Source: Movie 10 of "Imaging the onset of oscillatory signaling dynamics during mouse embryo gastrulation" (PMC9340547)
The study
The authors culture living mouse embryos on a light-sheet microscope, from gastrulation to early somite stages, and follow a reporter of the segmentation clock gene Lfng. They use mutants and a drug to test what Notch signalling and clock genes do in its early dynamics.

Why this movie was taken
It is part of the functional tests. The embryo is a Hes7-/- mutant (label "Hes7 KO"); Hes7 is a core segmentation clock gene that acts in a negative-feedback loop. The only signal shown is LuVeLu (blue to cyan), a Venus fluorescent reporter driven by a regulatory sequence of Lfng; brighter means more reporter. The same embryo is seen from posterior (top) and from the distal end (bottom), probably as maximum intensity projections. The clock (h:min) runs from -08:24 to 27:24; the authors set 00:00 at the early allantois bud stage. The frame interval is not stated for this movie (generally 10-20 min in the paper). Scale bar 200 µm.

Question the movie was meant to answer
How does LuVeLu signal change in space and time in an embryo lacking Hes7?

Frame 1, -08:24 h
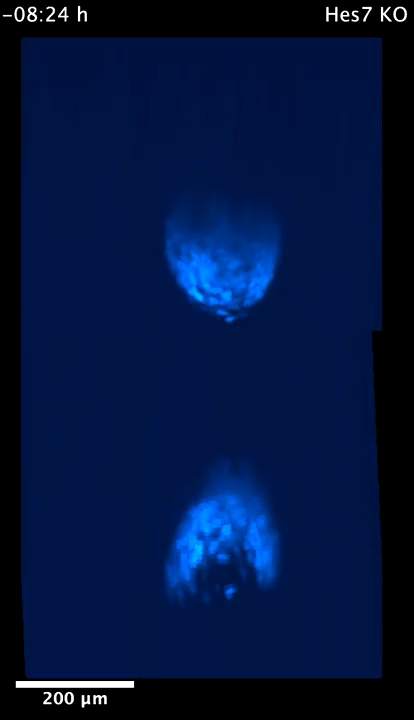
This is a gastrulating mouse embryo, a cup of epiblast in which cells leave the epithelium through the posterior primitive streak and spread around both sides as mesoderm, some of it destined to become presomitic mesoderm and then somites. In the normal segmentation clock, Notch signalling activates Lfng and Hes7, and the short-lived Hes7 protein then represses both genes. The delay and decay in this loop produce pulses, and Lfng, a glycosyltransferase that modifies Notch, feeds back on the signal. LuVeLu reports the Lfng regulatory sequence, so it should rise and fall with the clock. Removing Hes7 asks whether early Lfng dynamics need this repressor; in later Hes7-null embryos, Lfng is known to stay on across much of the presomitic mesoderm.

About eight hours before the early allantois bud stage, the promoter is already active, so switching it on does not require Hes7. From the distal end, expressing cells form a horseshoe that closes posteriorly and sends arms along both flanks, fitting streak and young mesoderm wings. The distal-anterior midline is nearly silent apart from an isolated bright cell or small cluster. Neighbouring cells differ in level, suggesting uneven activation. One time point cannot distinguish steady expression from a pulse.

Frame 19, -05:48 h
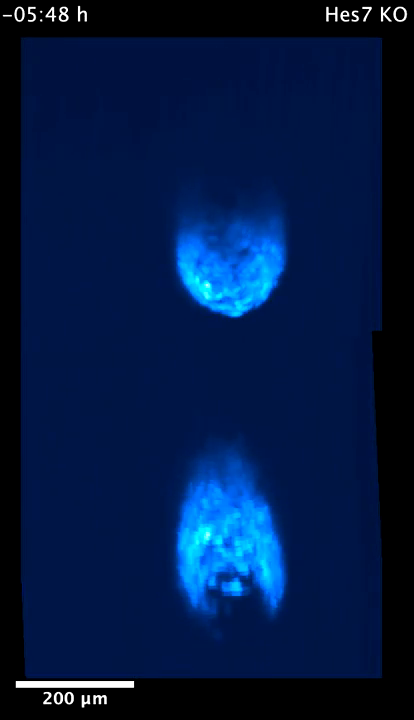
The Lfng promoter is becoming more active through the streak and mesoderm wings, without a shared off phase over these 2.6 hours. LuVeLu climbs mostly until about -06:12 and then holds, with the strongest cells on one flank beside the midline. LuVeLu's Venus is built to be short-lived, so a sustained signal implies continuing transcription. That fits losing Hes7 repression, but a slow rise or the top of a long pulse would look the same over so short a window.

Expressing cells also fill in toward the distal tip, narrowing the silent midline, as expected if the streak is extending and supplying mesoderm. By -05:48 a small bright group appears at the distal midline, just ahead of the main domain; its suddenness suggests new activation near the anterior streak, though cells may have moved into view.

The isolated anterior cell shifts farther anteriorly and fades by about -06:36, so individual cells may still lose expression without Hes7, unless it simply left the well-imaged region.

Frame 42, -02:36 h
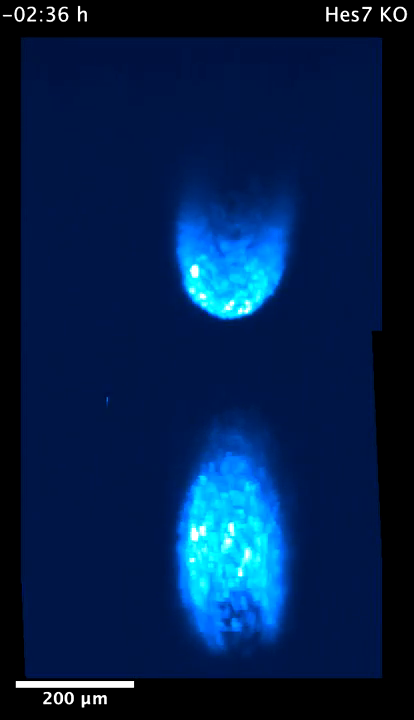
The mesoderm of this Hes7-null embryo is driving the Lfng promoter much harder, but not at a steady pace. LuVeLu sags modestly to about -04:48 to -03:48, then rises sharply from -03:12 to its highest level so far by -02:36, most strongly in and beside the distal streak region. The rise spans many cells on both flanks, suggesting a shared change in input or responsiveness, probably Wnt or FGF. It need not come from losing Hes7: a reporter embryo with normal Hes7 in the same study also climbs over several hours during gastrulation. Whether this is a lasting developmental step or the start of a pulse depends on a later fall. The dip is shallow, and expression never switches off.

One flank cell or small cluster stays bright throughout, shifting laterally, so it is not following its neighbours.

The small midline group moves anteriorly and dims, like the earlier isolated cell, and further positive cells follow the same path. That favours migrating cells, possibly axial mesoderm from the anterior streak, over my earlier suggestion of local activation. Patchily expressing cells now fill much of the anterior gap.

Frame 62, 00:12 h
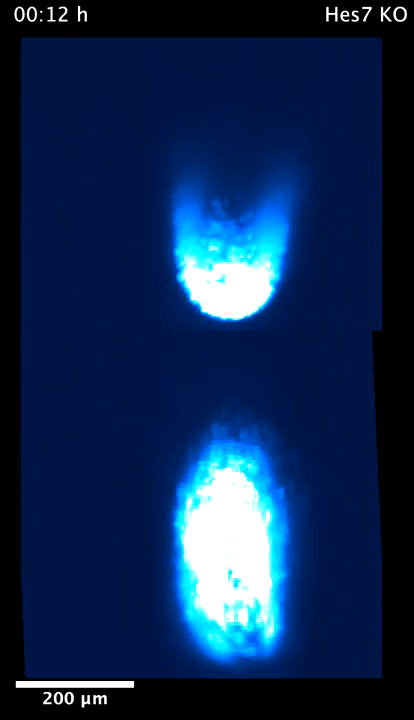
The Hes7-null mesoderm keeps driving the Lfng promoter harder instead of falling back. LuVeLu gains modestly until about -02:12, then climbs steeply from clusters around the distal streak, which merge and spread along the midline and into both flanks. The upswing has now lasted over three hours, longer than a full cycle of the later mouse clock (about two hours), so it does not look like an ordinary clock pulse. Weak repression is not needed to explain it: in the same study the control embryo is just as saturated at this stage, and another embryo with normal Hes7 also climbs over hours. A developmental surge shared with normal embryos is the simpler reading. The display is now saturated distally, so it would hide a plateau, small oscillations or differences between neighbours.

The proximal streak and proximal wings stay much dimmer. In fate maps, distal streak gives more paraxial mesoderm, so regional inputs, probably Wnt and FGF, still restrict expression without Hes7.

Expression fills most of the anterior midline gap. A small dim midline patch within the bright domain persists to 00:12, possibly the forming node or its axial derivatives.

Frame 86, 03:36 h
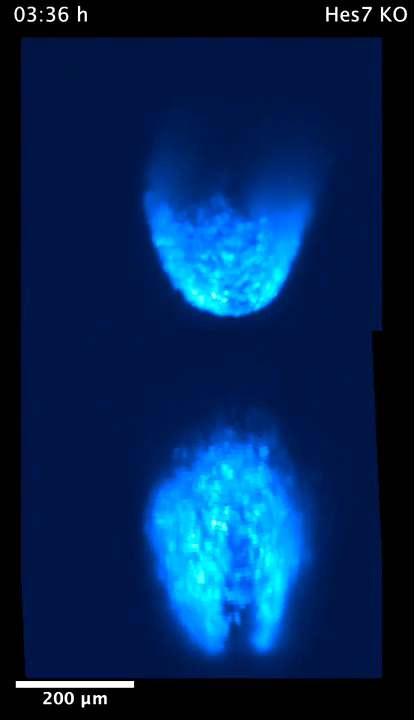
The Hes7-null mesoderm can turn its Lfng promoter down again. LuVeLu stays near its maximum until about 00:48, then falls through the whole distal domain, patchily at first and steeply after 01:12, with the last bright cells beside the midline. The proximal flanks change much less, so bleaching alone is unlikely. The rise and fall together make one slow, broad pulse, roughly six to seven hours from upswing to near-trough. It is not peculiar to this mutant: the study's control embryo also dims from a saturated peak at this stage, first in the streak while its lateral wings stay bright longer. Embryos without RBPJ or treated with the Notch-pathway inhibitor DAPT dim too. Neither Hes7 nor normal Notch signalling therefore seems necessary for the fall; probably a developmental input such as Wnt or FGF changes as the short-lived Venus decays. One rise and fall is not an oscillation, and expression remains on throughout.

The mesoderm also broadens laterally, which could thin the projected signal somewhat. The dim midline patch lengthens and opens anteriorly, separating two expressing wings with only a few positive cells between them. That strengthens the node and axial mesoderm reading, since midline derivatives would not be expected to sustain Lfng.

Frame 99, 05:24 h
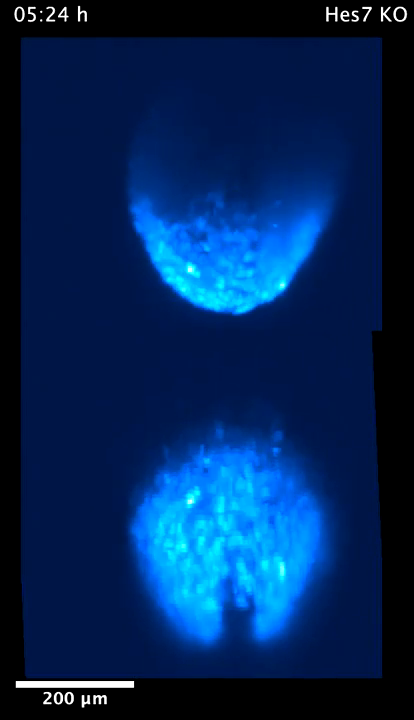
The Hes7-null mesoderm stops shutting down its Lfng promoter and settles at an intermediate level. LuVeLu changes little across the distal domain, with no new tissue-wide rise by 05:24. Venus is short-lived, so transcription must continue. The earlier pulse has therefore relaxed to a plateau rather than to an off state, and a repeating rhythm is still not shown.

Cells behave more individually now. One on one flank stays brighter than its neighbours from about 04:36, and another on the opposite flank brightens by 05:24. Without Hes7, neighbours may be poorly synchronised, though noisy transcription would look the same.

The expressing domain widens by roughly a fifth as the mesoderm spreads or the embryo grows. The proximal flanks fade further, and the proximal streak becomes patchier, so expression concentrates distally.

The posterior part of the dim midline patch fills with positive cells, leaving a short anterior notch containing a few of them. This weakens my reading of the whole patch as node and axial mesoderm; the notch still fits axial tissue.

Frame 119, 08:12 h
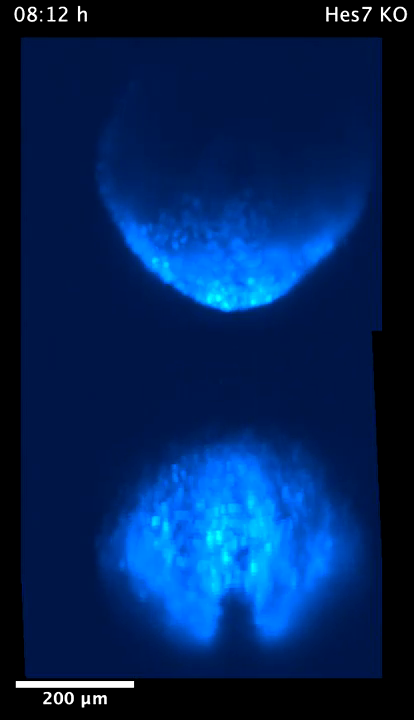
The Hes7-null mesoderm lowers Lfng promoter activity along its flanks, while cells around the distal midline stay active and are the brightest group by 08:12. My plateau reading therefore needs correcting: expression is drifting down regionally. Probably the spreading lateral cells are leaving the Wnt, FGF or Notch environment near the distal streak, although the widening, flattening cup also thins and tilts the tissue, dimming its projection. No tissue-wide upswing follows the broad pulse. That says little about Hes7 yet, because in the study's control embryo clear waves become visible only around or after this time, and small or unsynchronised oscillations could be hidden.

Single cells still turn down independently. The bright cell on one flank fades by about 06:24, whereas the opposite bright focus resolves into two or more cells, shifts laterally and dims more slowly; division or neighbouring expression could explain the pair.

The anterior notch loses its last positive cells and stays sharply bounded, strengthening its identity as axial tissue with little Lfng promoter activity. Proximal streak expression becomes sparser.

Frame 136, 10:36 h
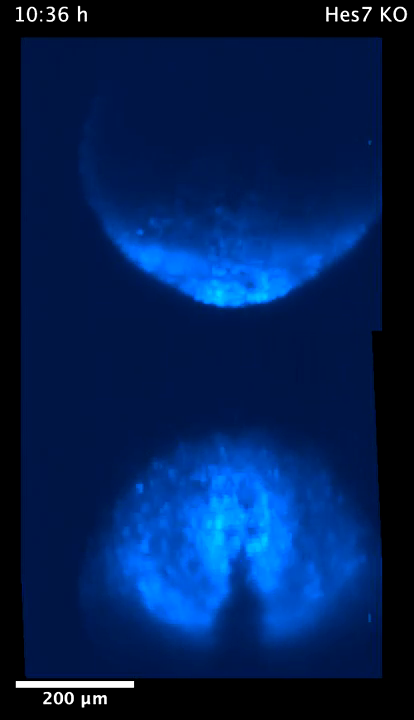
The distal midline cells of this Hes7-null embryo hold high Lfng promoter activity, with a slight gain to about 09:36, then begin to turn it down together on both sides of the midline. By 10:36 the loss is modest and gradual, not a shut-off. A loss shared by so many neighbours suggests a common brake or falling input, probably waning Notch, Wnt or FGF, or repression by another Hes protein. The preceding rise is too small to call a second pulse, and no silent phase follows.

The flanks keep drifting down, unequally: one dims more, though it now reaches the edge of the imaged field, and tilt or tissue depth could contribute, while the other keeps an arc of expression along its anterior edge, perhaps maturing presomitic mesoderm. The proximal streak is nearly silent by 10:36.

From about 10:12 the axial notch extends posteriorly as a tapered wedge between the bright cells, with negative cells scattered just behind its tip. This fits axial mesoderm lengthening as the node regresses, but midline cells switching off in place would look similar.

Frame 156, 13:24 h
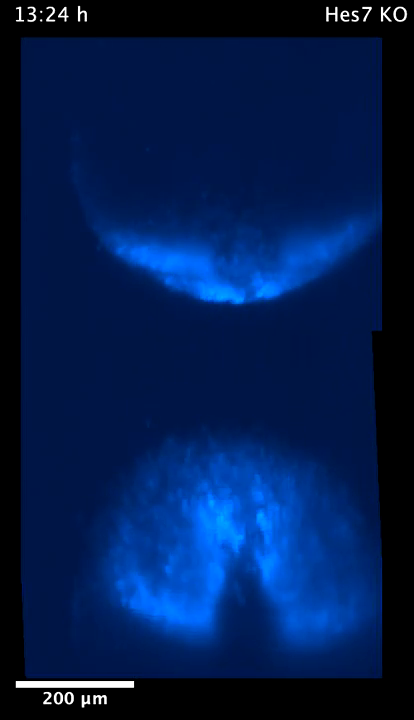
The Hes7-null mesoderm goes on lowering Lfng promoter activity without a new tissue-wide rise. The distal midline cells dim unevenly, with a few flaring and fading on one side between about 11:00 and 12:00, and their decline slows from about 12:24. Over these hours the study's control embryo sends repeated Lfng waves through its wings, roughly every two to two and a half hours. Nothing comparable appears here, which fits loss of regular rhythm, although small, unsynchronised cycles could still be hidden.

What persists is spatial pattern. From the posterior, expression resolves into two wings flanking a dim streak, as expected if presomitic mesoderm keeps Lfng on while the streak shuts it down. One wing keeps its anterior arc; the other fades further, though tilt, depth or the edge of the imaged field may add to the asymmetry.

The axial notch widens, mostly at its anterior base, while its tip barely advances, so my suggestion of node regression gains little support. Instead the wings are probably being parted by broadening midline tissue, or their medial cells are switching off. By 13:00 a thin dim seam behind the tip separates uneven columns of positive cells.

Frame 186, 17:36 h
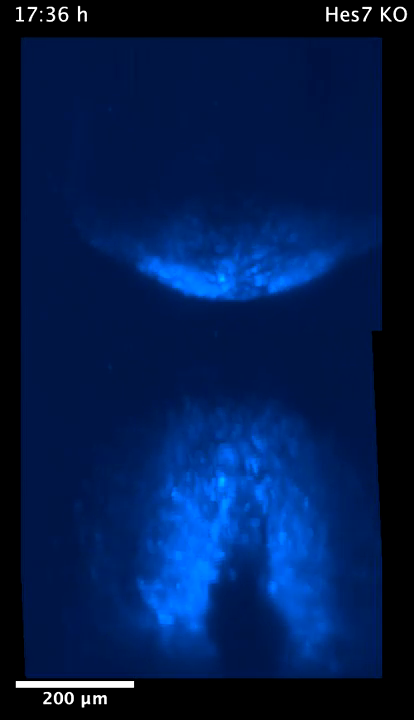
The Lfng-expressing mesoderm of this Hes7-null embryo is being reshaped into two presomitic columns. Its expressing domain narrows by roughly a fifth after about 14:00 and extends posteriorly, while the far flanks go nearly dark and the anterior arc draws in beside the axis. Paraxial cells probably converge and pack together as lateral cells switch Lfng off, but folding of the embryo could also narrow the projection. Both columns look brighter and more even by 16:12 to 17:36, a modest gain that denser packing could explain as well as transcription, so I would not call it a new pulse. No stripes form, whereas the study's control embryo carries distinct anterior Lfng stripes in its wings at this time.

Discrete positive cells fill the dim streak region from 14:00, joining the two wings. This corrects my idea that the streak was simply shutting Lfng down: cells are switching it on there, or positive cells are moving in. Levels differ between neighbours, and an occasional cell stands out.

The axial notch broadens again and its tip retreats slowly, by about 45 µm, as the whole expressing domain extends posteriorly. A dim, sparsely positive zone lies behind the tip, probably node or axial precursors.

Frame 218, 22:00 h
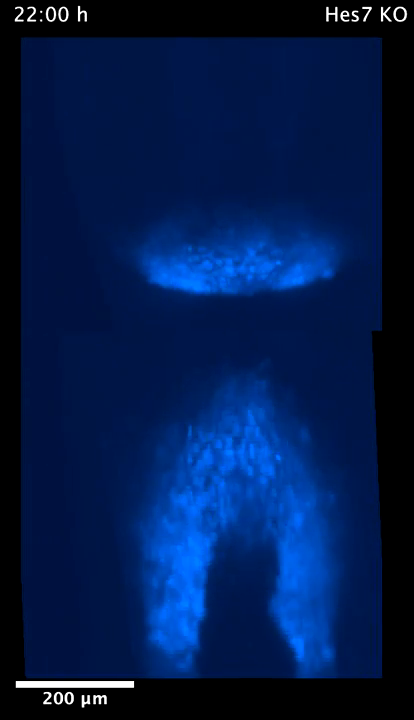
The Hes7-null embryo is now organising its Lfng-expressing mesoderm into two elongated presomitic columns joined posteriorly by an arch of positive cells. LuVeLu stays on along both columns for more than four hours, with no shared off phase, travelling wave or separate anterior stripe visible. In the normal presomitic mesoderm, Lfng sweeps forward in waves, so this fits persistent transcription without Hes7 repression, with unsynchronised cycles still possible. Small medial foci do brighten and fade, such as one beside the dim midline zone around 19:48.

The columns lengthen anteriorly until they reach the limit of the imaged volume, so segments forming farther forward could be missed. They become more sharply bordered as residual flank expression disappears, although the domain narrows little further. Posteriorly, discrete positive cells crowd the streak region, and the arch extends as a taper by 21:24, as if the axis were elongating.

The axial notch becomes broad and blunt, probably through widening midline tissue, with its posterior limit edging back only about 35 µm. A lone positive cell inside it dims by 19:48 and is gone by 20:24, switching off or moving out of view.

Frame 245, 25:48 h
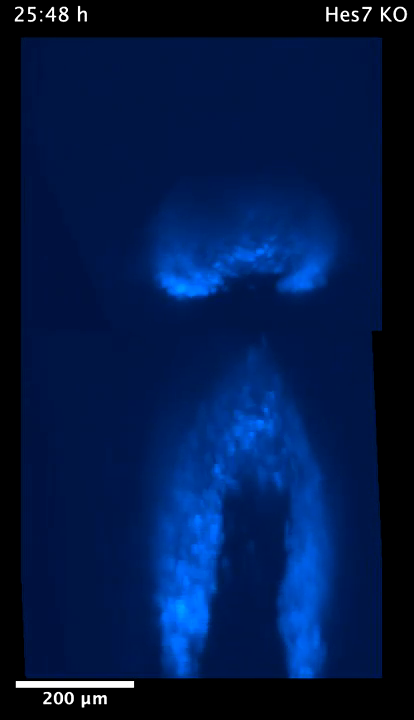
The Hes7-null embryo is now lengthening its axis, and Lfng-expressing cells retreat posteriorly ahead of the axial notch. The posterior end of the notch moves back steadily by about 100 µm, roughly three times faster than in the preceding hours, while a bump on one column's medial border stays almost in place. This revives node regression with axial mesoderm laid down behind it, although midline cells switching off, or some tilt, could contribute. By about 24:12 the posterior view shows a dark midline gap between the column ends, as if the tissue were folding.

The columns narrow and straighten, consistent with convergence of presomitic mesoderm. LuVeLu persists along both without a clear travelling wave, but becomes less even. The streak and arch cells hold their level until about 25:12 and then begin to dim, followed by the posterior parts of the columns, while the anterior parts brighten slightly. In one column an anterior patch stays bright from about 23:12, perhaps cells nearing segmentation, but it is not a discrete stripe. A few weakly positive cells appear in the notch from about 24:00 and remain there, so not every cell within this presumed axial territory is silent.

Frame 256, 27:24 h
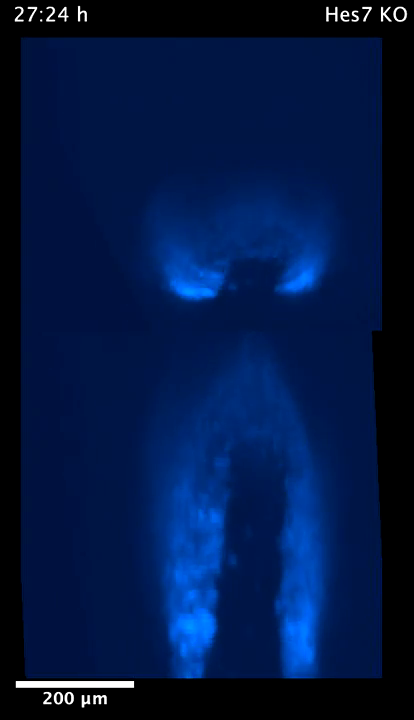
The posterior cells of this Hes7-null embryo turn the Lfng promoter down together, while the anterior presomitic columns keep it on. The dimming that began shortly after 25:12 in the streak and arch steepens from about 26:24, and by 27:24 only a faint haze remains; both views lose these cells, though tissue sinking deeper could contribute. The posterior parts of the columns also fade, whereas their anterior parts hold their level. Some brake or falling Notch, Wnt or FGF input must still act without Hes7 if the loss is transcriptional. This could be one half of a cycle, but the movie ends before any recovery.

The axial notch retreats posteriorly by about another 80 µm. Node regression probably contributes, but some of this retreat must reflect medial cells losing signal as the arch fades.

In one column the bright anterior patch tightens into a rounded block with a narrower neck anteriorly, shifting slightly anteriorly, close to the limit of the imaged volume. It may be an early segment, but no clear boundary is visible and the opposite column shows only a vaguer counterpart; later Hes7-null embryos lack regular segment stripes (PMC2776510). Across the movie, Lfng expression without Hes7 varies in space and time, but shows no regular tissue-wide rhythm.

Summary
In the segmentation clock, Notch activates Lfng and Hes7, and Hes7 normally represses both, so LuVeLu should pulse. In this Hes7-null gastrula, streak and mesoderm-wing cells already express LuVeLu at -08:24. Expression climbs steeply from about -03:12, saturates the display distally around 00:12, and falls from about 00:48 to an intermediate level by 03:36. Because Venus is short-lived, that fall implies reduced transcription. The study's control embryo also falls from a saturated peak at this stage, so this is a developmental pulse that the mutant keeps.

Expression then drifts down along the spreading flanks but persists around the distal midline, which declines gradually from about 09:36. A nearly silent midline notch, probably axial tissue, opens between two expressing wings. After about 14:00 the wings narrow by about a fifth into presomitic columns, probably by convergence, which lengthen and straighten while keeping Lfng on. After 22:00 the notch retreats posteriorly faster, and from about 25:12 streak and arch cells dim together, steeply after 26:24.

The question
Without Hes7, LuVeLu makes one broad rise and fall (-02:36, 00:12, 03:36), then persists with regional and cell-to-cell changes. It concentrates distally (08:12), then in two columns (17:36 to 27:24), with no regular tissue-wide rhythm, travelling wave or clear stripe series visible. The control embryo, filmed separately, sends waves through its wings every two to two and a half hours from about 08:00 and forms anterior stripes. Hes7 is therefore not needed to start Lfng expression, for the early pulse or for its fall, whereas the missing waves fit a need for Hes7 feedback.

The movie answers partly. It describes the spatial and temporal pattern well, but this is one embryo. Saturation near 00:12, projection and changing tissue shape could hide small or unsynchronised cycles, and the columns run out of the imaged volume anteriorly, where segments would form.

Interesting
First, the broad pulse (about -03:12 to 03:36) ends without Hes7. Embryos lacking RBPJ or treated with the Notch-pathway inhibitor DAPT also dim after their peak, so falling Notch is unlikely to be the whole cause; a changing Wnt or FGF input is a guess. I am confident of the fall, unsure of its cause. Timed Wnt or FGF inhibition and a constitutive reporter for normalisation would test this.

Second, streak and arch cells dim together after about 25:12, then the posterior columns, while the anterior columns stay on. This may be half a residual cycle or a lasting posterior shutdown; tissue sinking deeper could contribute. Confidence is moderate. Longer imaging, single-cell tracking and Lfng intron staining would separate these.

Third, the notch's posterior limit creeps back at about 10 µm per hour until 22:00, then retreats about 180 µm by 27:24. Node regression may accelerate then, but medial cells losing expression must explain part of the late retreat. I am confident of the retreat, less so of the mechanism. A nuclear label with a Noto or Brachyury reporter would distinguish movement from switching off.

